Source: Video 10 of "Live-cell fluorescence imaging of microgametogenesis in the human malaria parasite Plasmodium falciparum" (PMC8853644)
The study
The authors develop a widefield live-imaging workflow, using commercial dyes, to follow how a P. falciparum male gametocyte turns into male gametes (microgametes), and use it to examine drug effects on this process.

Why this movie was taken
It belongs to the set covering the last stage, called exflagellation, about 15 min or more after activation. Mature NF54 gametocytes were grown in human red blood cells and activated at room temperature (21°C) in xanthurenic acid-containing medium; no drug is mentioned for this movie. Magenta is SiR-tubulin, a live dye that binds microtubules, including those of axonemes (the microtubule cores of the gamete flagella). Red blood cells and DNA are not shown in this movie. Single panel, one optical plane (2D, x100 oil objective), so anything leaving the focal plane blurs or disappears. Frames were taken with no delay between them; the exact interval is not stated, and there is no printed clock or scale bar. The caption links it to Fig 3B, though the paper's figure references are inconsistent.

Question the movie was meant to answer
How do the labelled microtubule structures look and move over time during exflagellation?

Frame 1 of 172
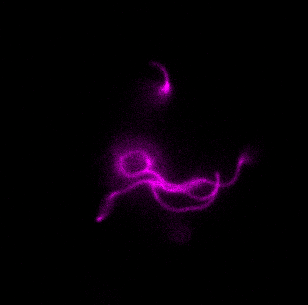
The system is a *Plasmodium falciparum* male gametocyte at exflagellation, when one cell becomes up to eight motile male gametes. From other work, cooling and xanthurenic acid trigger three rapid rounds of genome replication while eight axonemes assemble directly in the cytoplasm, coiled around the nucleus. Dynein-driven sliding of the axonemal microtubules then makes them beat, and in the related *P. berghei* each gamete emerges basal-body end first, bringing its axoneme and a haploid nucleus (PMC10719364), and leaves a residual body behind. The free outer tips therefore probably carry the basal bodies, and the last part to leave is the far end of the axoneme. SiR-tubulin reports the microtubules here, so the movie can test how axonemes are arranged and move, but not whether DNA went with them.

The cell already appears well into exflagellation: several long axonemes extend from a shared thick bundle and separate into individual curved filaments, some crossing or looping back. The ring beside the bundle, wrapped in diffuse signal, is probably the residual body with one or more axonemes still coiled in it, although a looped emerged gamete could look similar. The haze may be out-of-focus microtubules or unpolymerised tubulin. A short filament stands apart from the bundle; it could be a detached gamete or part of an axoneme whose connection lies outside this plane, so the gametes cannot be counted reliably. Beating cannot be judged from one frame, but the bends give a starting shape.

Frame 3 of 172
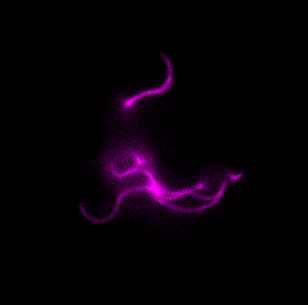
The emerged axonemes are actively beating while still gathered at a common attachment beside the residual body. The filament on the residual body's side of the bundle bends into a deep curve, and that bend then moves outward toward its free tip. This is probably a travelling wave powered by dynein sliding, since drift would carry the filament along without reshaping it so strongly. On the opposite side, the filaments of the thick bundle also change curvature and separate further, while their junction moves much less, so they are not moving as one rigid strand.

The ring loses its upper arc and its lower part becomes wavy, suggesting that the coiled axoneme is flexing or tilting out of focus; this does not yet show it uncoiling or leaving. The apparently short separate filament is actually longer, since much of it has now come into the focal plane. Its bright end points toward the residual body, but may just be dipping out of the plane, so its attachment remains unresolved.

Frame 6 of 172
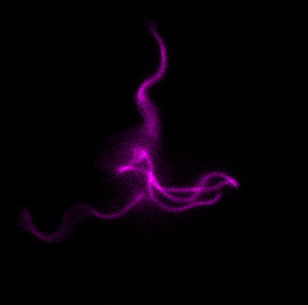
The emerging gametes keep beating on their own while tethered to the residual body, and their strokes now seem to pull on it. The filament that looked separate can now be followed back as a blurred stretch almost to the residual body, so it is probably an attached gamete whose inner part had been out of the plane; overlap at different depths remains possible.

On the opposite side, the gamete beside the bundle reaches much farther out and carries several bends at once. Since axonemes are known to be assembled before emergence, this is more likely the gamete sliding out, or more of it entering focus, than microtubule growth. Its signal fades just before the junction, which could be early release or a dip out of plane.

At least three bundled axonemes draw together and then splay with different curves, so their beats are not locked. The coiled axoneme's ring briefly reappears, then folds into an angular shape, which fits flexing or tilting and does not yet show uncoiling.

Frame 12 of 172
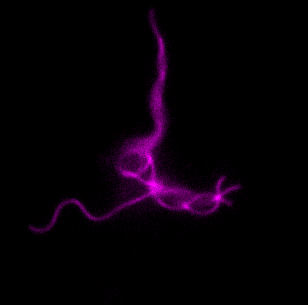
The gametes keep beating and none swims away, but the long gamete opposite the bundle now lies almost wholly outside the residual body. In several views it runs from its free tip to an inner end that stops short of the bundle while still in focus, and only then does it swing back to touch the common junction. Its length stays nearly the same as its shape changes, so the inner end may already be loose and resting against the junction, although a last stretch dipping out of plane would look the same. It alternates between nearly straight and strongly waved, ending with two smooth bends in sharp focus, which fits dynein-driven bending sampled too sparsely to give a beat rate.

The gamete on the residual body's far side now runs continuously into the ring. Its inner part is therefore probably still coiled there, although overlap with another coil is possible. The ring itself stays angular for several frames, then reopens as the residual body shifts slightly, so its folding was mostly tilt or flexing, not uncoiling. Beating strokes probably cause that tilt.

The bundled axonemes cross at tight points and splay into at least three tips, still out of step. Such crossings may be entanglement or simply overlap in projection.

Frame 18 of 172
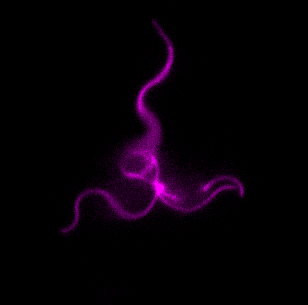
The gametes keep beating without swimming off, and the long gamete's bends now reach right up to the shared junction. Its straight inner part bends into a deep trough beside the junction, flattens, then bends again, drawing its free tip closer to the residual body. Its visible length changes little, so deeper bending explains this better than retraction, and it suggests active dynein sliding along that inner part, although sampling is too sparse to fix wave direction.

The bundled axonemes' earlier tight crossings come apart and new ones form, so they were probably overlaps or brief contacts rather than lasting entanglement. One gamete curls its tip into a hook while its middle disappears; a stub at the junction may be its inner part, with the gap out of plane. A third tip swings away and then vanishes, which cannot be called detachment.

The far-side gamete's stretches go in and out of focus as it bends, consistent with three-dimensional motion. The ring and the two strands linking it to the junction barely change, so there is still no visible uncoiling.

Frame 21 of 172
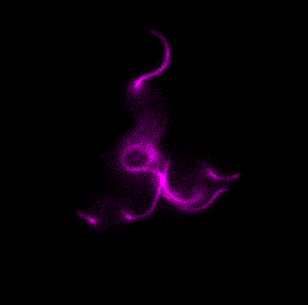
The long gamete opposite the bundle goes on making large bends: its trough and outer crest appear farther out in the next view, it then largely leaves the plane, and a new trough appears beside the junction. This could be a dynein-driven wave moving toward the free tip, but nearly the whole shape changes from one view to the next, so the direction cannot be read safely. Its gap has bright facing ends, probably where the axoneme turns along the optical axis, so the gamete is bending in depth rather than breaking.

The far-side gamete's middle similarly fades, returns blurred and fades again while its tip curls. In the bundle, the stub lengthens toward the detached-looking outer stretch as that stretch reverses curvature, strengthening the case for one gamete.

One strand linking the ring to the junction disappears, and a short spur then swings at the junction back toward the ring. The spur lines up with the opposite gamete across the junction, so it may be that gamete's inner end lying across the bundle; the displaced strand or another axoneme remains possible. The ring stays closed, with no clear uncoiling, and no gamete swims away.

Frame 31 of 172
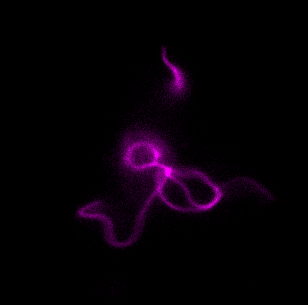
The gametes go on beating without any swimming away, and two different strands leave the junction on the bundle side in turn. At first the short spur swings outward while the opposite gamete lies in line with it across the junction; the two lengths together come close to one whole axoneme, and the spur is gone once the opposite gamete can be followed whole outside the junction. So the spur is probably that gamete's inner end crossing the bundle. Later a continuous arch leads from the junction to the long outer filament while the opposite gamete still shows its full length. The arch is therefore a different axoneme, probably one bundled gamete bending through the plane.

The bundled axonemes then meet at an outer crossing and hold a looped outline through the last few views, while the gamete opposite keeps reshaping. They may be briefly stuck together, slowing their strokes, although sparse sampling of a repeating beat could look the same. The opposite gamete repeatedly breaks up and becomes whole again, ending in a tight tip bend, confirming that its gaps are depth changes.

The far-side gamete's blurred inner stretch disappears and its tip ends nearer the residual body. Deeper bending out of plane is likely, but its attachment is again unproven. The ring stays closed, its lower arc running into the junction, so at least one axoneme probably remains coiled.

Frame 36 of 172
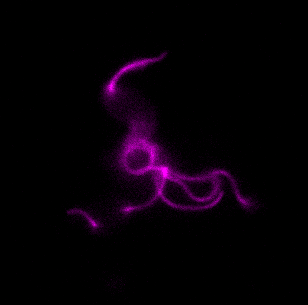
The far-side gamete is still tethered, and the bundled gametes are not firmly stuck together. The far-side gamete bends so steeply through the plane that only its tip remains visible; its outer part then returns as a long arc, with a blurred S-shaped stretch leading back to the haze around the ring. That restores the case for attachment at the residual body, although overlap at another depth is still possible.

In the bundle, the outer meeting point shifts and then opens, leaving separate ends, while the inner gamete goes from nearly straight to a deep trough. This weakens my earlier idea that the whole group was stuck. The lowest gamete's inner arc, however, barely changes, so it may be stalled or held, or its beat may be sampled at similar phases. It also keeps meeting the opposite gamete just beyond the junction, perhaps by lateral contact, while that gamete continues to reshape beyond it. The ring remains closed, with no uncoiling or release visible.

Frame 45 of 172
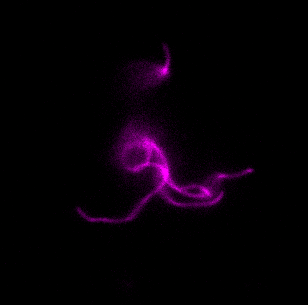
The gametes remain tethered and beating, and a strand twice comes into focus rising from the junction along the outside of the ring, probably not the same axoneme each time. The first time it leads into a blurred plume toward the far-side gamete while the opposite gamete already shows its full length outside, so it belongs to another axoneme and may be the far-side gamete's path to the junction. The second time, the opposite gamete's outside part is about a quarter shorter, and the strand's length closely makes up the difference. That strand may therefore be the opposite gamete's inner end, drawn back alongside the residual body. The far-side gamete's visible tip shortens and then bends sharply, probably as most of its length swings out of plane, and its attachment stays unresolved.

The lowest bundled gamete keeps nearly the same arc while its neighbours pass through several shapes, including an inner gamete that ends in a tight loop. That favours a stalled or weakly beating axoneme over chance sampling, though its arc finally flattens. The opposite gamete breaks up and reappears whole twice, consistent with repeated bending in depth.

The ring fades and deforms when the side strand appears but looks closed in between, so tilting still fits better than uncoiling.

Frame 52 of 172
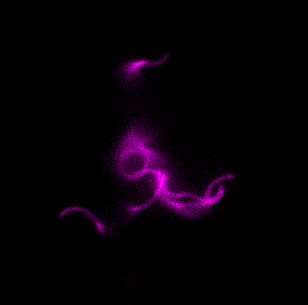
The opposite gamete first lies partly across the bundle and then slides out again. Early in the interval a sharp-ended arm stands beside the ring, in line with that gamete through the junction, and the two together have the length of one axoneme; a few views later the arm is gone and nearly the whole gamete lies outside. Its inner end therefore looks loose from the residual body but held by the bundle, although two overlapping axonemes remain possible. The gamete is whole with a deep trough just before its middle vanishes, so this is again bending in depth rather than breakage.

The bundled gametes briefly move almost as one, then separate. They draw into a shared deep trough and hold it through several views, before parting first near the junction and then splaying into crossing tips. Lateral contact or hydrodynamic coupling could align their beats this way, but overlap in projection may exaggerate it. The lowest gamete follows into that trough and then blurs, so my stalled-axoneme idea is weaker, although its neighbours may be carrying it passively.

The far-side gamete's visible tip reshapes less, while its bright inner end, probably where the axoneme turns along the optical axis, swings to lie above the residual body. No continuous link to its attachment is visible. The ring remains closed, and nothing swims away.

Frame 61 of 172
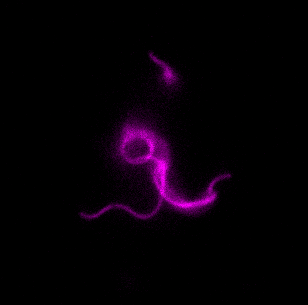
The opposite gamete is drawn back toward the residual body while it goes on beating. Its outside part loses about a third of its length within a few views although it is in focus from tip to bundle at both ends of that run, and the stalk between bundle and ring thickens and shows a narrow split, as expected if its inner end now lies alongside. It ends with alternating bends along its length, as expected of dynein-driven bending.

The bundled gametes close up again, so their contact near the junction seems to recur. The loops between them narrow, their inner portions blur, and they end as one thick shared arc with a single tip hooking free. Lateral or hydrodynamic coupling fits, though overlap in projection could look the same. This arc changes little while the opposite gamete beats vigorously.

The residual body shifts away from the bundle late in the interval as the stalk straightens, probably because beating strokes move it. The ring remains closed. A strand briefly leaves the ring's far edge toward the far-side gamete, whose tip then flips over. That supports my frame 12 idea that its inner part is coiled there, but a hazy strand also links the ring's side to the junction, so its attachment is unresolved. No gamete swims away.

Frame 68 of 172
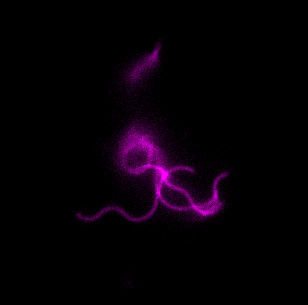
The opposite gamete now shows what looks like a loose inner end on the far side of the bundle. A sharp-ended arm appears beside the residual body, swings out over the bundled gametes and stays there as a short arc; in one view it forms a single straight line with the opposite gamete through the crossing. As the shape changes, the arm and the outside part together keep the same length to within a few percent, equal to the length this gamete showed when it lay wholly outside. One axoneme lying across the bundle, held by contact rather than by a fixed root, fits better than a separate axoneme anchored at the junction, though overlap cannot be fully excluded.

The opposite gamete flips between two shapes in alternate views, each matching the view two steps on far better than its neighbour. It is beating fast relative to the sampling, so the apparent shift of its trough says nothing firm about wave direction. The far-side gamete's tip also keeps flipping from side to side without following the arm, so the arm is not its root.

The bundled gametes' shared arc opens again: an inner one takes up an S-shaped bend, separating near the junction while still meeting its neighbour farther out. Their contact is therefore reversible, even if overlap exaggerates it. The ring stays closed, its lower arc traceable into the junction, which fits a still-coiled axoneme. No gamete swims away.

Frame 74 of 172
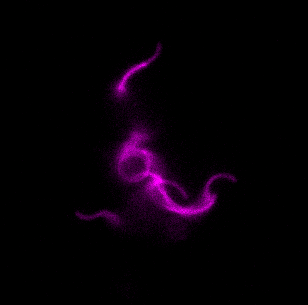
The gametes keep beating on their tether, and the bundled ones again split apart and then close into one thick arc. Their loops open wide before collapsing together, so the contact is repeated and reversible, consistent with lateral or hydrodynamic coupling, though overlap may exaggerate it.

The arm that swung over the bundle dips toward its neighbours, looks for a moment like a tall arch reaching the outer filaments, and then shows a free end again. While it can be traced, it lengthens as the opposite gamete's outside part shortens by the same amount. It is therefore probably still that gamete's inner end, curling down to touch or overlap the bundle, rather than part of a bundled gamete.

The opposite gamete forms a fresh trough near the junction, then loses the half nearest the junction to haze while its tip stays sharp, so bending in depth explains the gap better than release. The far-side gamete shrinks almost to a point, flips and flips back. A blurred plume leaving the ring's far edge is clearest as it returns, modestly supporting an attachment there, but the link remains unseen. The ring stays closed.

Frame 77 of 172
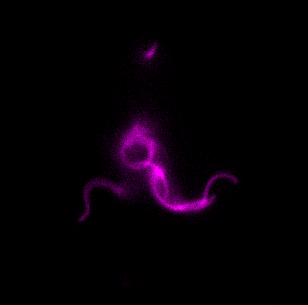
The gametes keep beating on their tether, and the opposite gamete again bends in and out of depth. It is a short tip with a blurred plume pointing to the junction, then a continuous axoneme sweeping under the ring into that junction, and then the part nearest the junction fades again as it swings toward the bundle. Its gaps are therefore still depth changes, not release.

The far-side gamete shortens step by step. Its bright inner end, probably where the axoneme turns along the optical axis, moves outward while the tip stays almost in place. A bend travelling toward the free tip fits this well, and depolymerisation is unlikely because this gamete has repeatedly regained its length. Its attachment remains unseen.

The arm closes onto the bundle, leaving a narrow loop near the junction. When the opposite gamete is whole, its outside length plus this loop again comes to about one axoneme, so the loop probably includes its inner end lying along its neighbours. A second loop opens farther out and closes again, so contact remains reversible, while the hooked tip barely changes. The residual body shifts with the steepening stalk, probably pulled by these strokes; the ring stays closed.

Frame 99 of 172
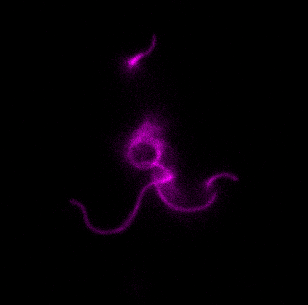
The gametes keep beating without any swimming off, and the place where the opposite gamete crosses the bundled axonemes shifts along the stalk. It first appears as a spur with a gap before its tip, then as a continuous wave, gaps again and ends whole, with a deep trough. When whole, its outside part is somewhat shorter than this gamete has shown before, so a short inner stretch probably lies along the stalk. In the final view it makes a sharp turn against the bundle before running outward. A contact that slides along the bundle explains this at least as well as a bend near a fixed root.

The bundled gametes open into narrow loops and close repeatedly, ending with one sharp arc amid haze, so the others have probably left the plane.

The far-side gamete runs through the same order again, from a point through a blurred plume to a long arc and back to a short tip, arguing further against depolymerisation and for a repeating beat. A strand at times runs along the ring's side from the junction toward the plume; it may lead to the far-side gamete or be the opposite gamete's inner end. The ring blurs briefly but stays closed afterwards, with no clear uncoiling.

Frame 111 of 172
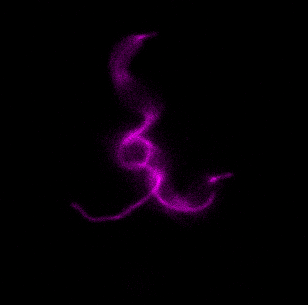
The far-side gamete now shows its path into the residual body: its inner stretch peels off the ring's far edge at a tangent, passes through a blurred S-bend and reaches the tip. A stub holds that tangential position through most of the interval while the outer part shrinks to a point, lengthens and shortens again, so the inner stretch is held while bends travel beyond it. This favours my frame 12 reading, that this gamete's inner part is still coiled inside, over a direct link along the ring's side to the junction. Because the ring's lower arc also runs into the junction, the axoneme may wrap the residual body before reaching it, but overlapping coils could look the same. The ring keeps its size and stays closed, so no uncoiling is evident.

The opposite gamete flattens its trough, blurs, then forms a fresh crest near the bundle and flattens again, so dynein-driven beating continues. The bundled arc hardly changes apart from its tip and haze, probably because contact or weak beating holds it. Nothing is released.

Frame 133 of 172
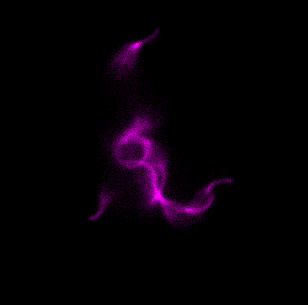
The opposite gamete is drawn far back across the bundle while it keeps beating. Its outside part shrinks to little more than a third of its full length, and as it does so a sharp strand stands out from the crossing along the ring's side, meeting and apparently running past the far-side stub. The two parts together equal one whole axoneme, so the strand is probably this gamete's inner end lying against the residual body rather than the far-side gamete's root, though overlap near the stub hides part of the path. The strand then separates from the stalk to leave an open loop, which is why the stalk seems to split in two.

The opposite gamete alternates trough and crest near the bundle, then blurs and leaves only its tip in focus. The crossing brightens as it does so, probably where the axoneme turns along the optical axis, so this is not release.

The far-side gamete's stub still leaves the ring's far edge at a tangent, which keeps the coiled inner part likely. Its visible tip now changes only a little between views and shortens in small steps before lengthening again, so it has slowed or weakened compared with the start. The bundled arc also barely moves, while the outer tip beside its end flicks repeatedly. The ring stays closed.

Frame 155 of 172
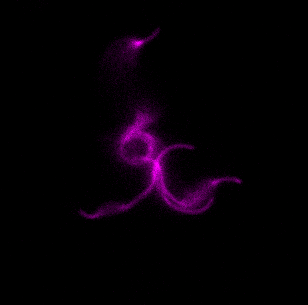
The opposite gamete now slides back outward across the bundle, and its inner end swings clear of the residual body. The strand beside the ring lengthens into a straight spur, swings out and back, then curls over as a sharp arm that stays out through the last views, much as an arm did around frames 62–69. The arm shortens as the outside part lengthens, and their sum stays within a few percent of one whole axoneme. This gamete is therefore probably free of the residual body at its inner end and held only where it lies against the bundle, although overlap of two axonemes cannot be fully excluded.

The tangential stub toward the far-side gamete does not follow the arm, so the two are separate. The opposite gamete keeps beating, gapping and refilling, and finally flattens near the bundle, still changing shape almost completely between views. The far-side gamete's tip, by contrast, now hardly changes from one view to the next, and two bundled axonemes keep a nearly fixed arc. Activity is therefore failing gamete by gamete rather than everywhere at once; spent energy, light damage or mechanical hindrance could each explain it. The crossing moves up to the ring. The ring stays closed, and no gamete leaves.

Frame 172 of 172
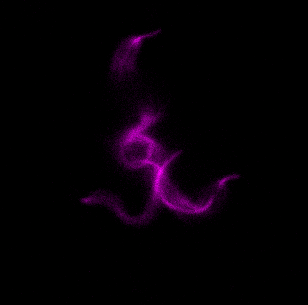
The swinging arm and the opposite gamete continue to behave as one axoneme, so this gamete has probably freed its inner end from the residual body while still lying against the bundle. The arm draws in and vanishes as the gamete blurs beside the crossing; both then return together as a nearly straight strand crossing the stalk, and finally as a continuous wave with the arm projecting beyond the crossing. When most of the gamete is outside, only a short arm remains, and the total length is unchanged. The crossing shifts along the bundle, so lateral contact, rather than a fixed root, probably holds this gamete. Two axonemes overlapping at different depths remain possible but would have to trade length exactly.

The opposite gamete still makes deep waves, so its dynein probably remains active. The far-side gamete has become nearly still: its tip holds one shape through the interval, and its blurred middle only returns at the end, with its attachment unresolved. The bundled axonemes keep almost the same arc and stay linked to the ring's lower arc. In *P. berghei*, glycolysis is probably the only fuel for the beat (PMC4150949), so uneven energy loss is one possible cause of this stilling, and light damage is another. The ring never clearly uncoils, and the movie ends with partial detachment likely but no gamete swimming away.

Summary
The male gametocyte is in exflagellation from the first frame, with several gametes emerged but held at a probable residual body. Dynein sliding, known from other work, probably powers their bending. Times are frame numbers, since the interval is not stated.

The gamete opposite the bundle is probably one axoneme lying across the bundle with a loose inner end. It lies almost wholly outside at frames 8–12, and an arm in line with it shows beyond the crossing at frames 20–24, 47, 62–70 and 138–172. Wherever both parts can be traced (frames 64–70, 128, 139–157 and 170), arm and outside part add up to the same length within about 4%, although the outside share ranges from about 40% to 90%. So it slides back and forth. Its gaps repeatedly refill, so it bends through the focal plane rather than breaking.

The bundled gametes close together and splay reversibly (frames 45–77); from about frame 99 one arc changes little. The far-side gamete, whose inner part probably leaves the ring at a tangent (frame 111), shortens and recovers repeatedly, then becomes nearly still after about frame 148. The opposite gamete keeps beating to the end. The ring, probably a coiled axoneme, flexes and tilts without clearly uncoiling. No gamete swims away.

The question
The movie answers the question partly. Labelled axonemes appear as long, thin, flexible filaments that converge near a persistent ring and bundle or cross beyond it (frames 1, 52). They move by changing curvature, often independently, which supports active beating rather than drift. They also shift lengthwise: the opposite gamete slides across the bundle. Over the movie, the bundle and far-side gamete change less and less between views while the opposite gamete does not.

The opposite gamete sometimes repeats its shape every second view (frames 64–66), so its beat is undersampled and neither frequency nor wave direction can be read. In the far-side gamete, the in-focus part shortens stepwise toward the free tip (frames 112–120), which suggests bends moving outward, unless sampling misleads. In *P. berghei* basal bodies emerge first (PMC10719364), so "outward" need not mean base to tip. The single plane prevents a gamete count. Without a DNA label, the movie cannot show whether these gametes carry nuclei.

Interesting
First, the opposite gamete seems free of the residual body early, yet stays held where it crosses its neighbours. Contact could then delay release after the axoneme has let go; *P. berghei* gametes are reported to stay stuck to residual bodies 10–20 minutes after induction (PMC11246575). Confidence that arm and gamete are one axoneme is fairly high; that contact alone holds it is moderate. Fast volumetric imaging with membrane and basal-body markers could test it.

Second, activity fails unevenly. Male gametes of *Plasmodium* are reported to have fast, slow and immotile states and to rely on glycolysis (PMC4150949), so energy loss could be involved, but light damage or entanglement could do the same. Another untreated recording of this set (Video S11) also grows still with time, so the imaging itself is a real suspect. Confidence in the slowing is high, in any cause low. Varying light dose and glucose would separate them.

Third, the ring stays closed while emerged gametes beat. It may be an axoneme that failed to emerge, or the coiled last part of an emerged one. Confidence in a coil is moderate, in failure low. Longer imaging with DNA and membrane dyes, then expansion microscopy of the same cell, could trace it.

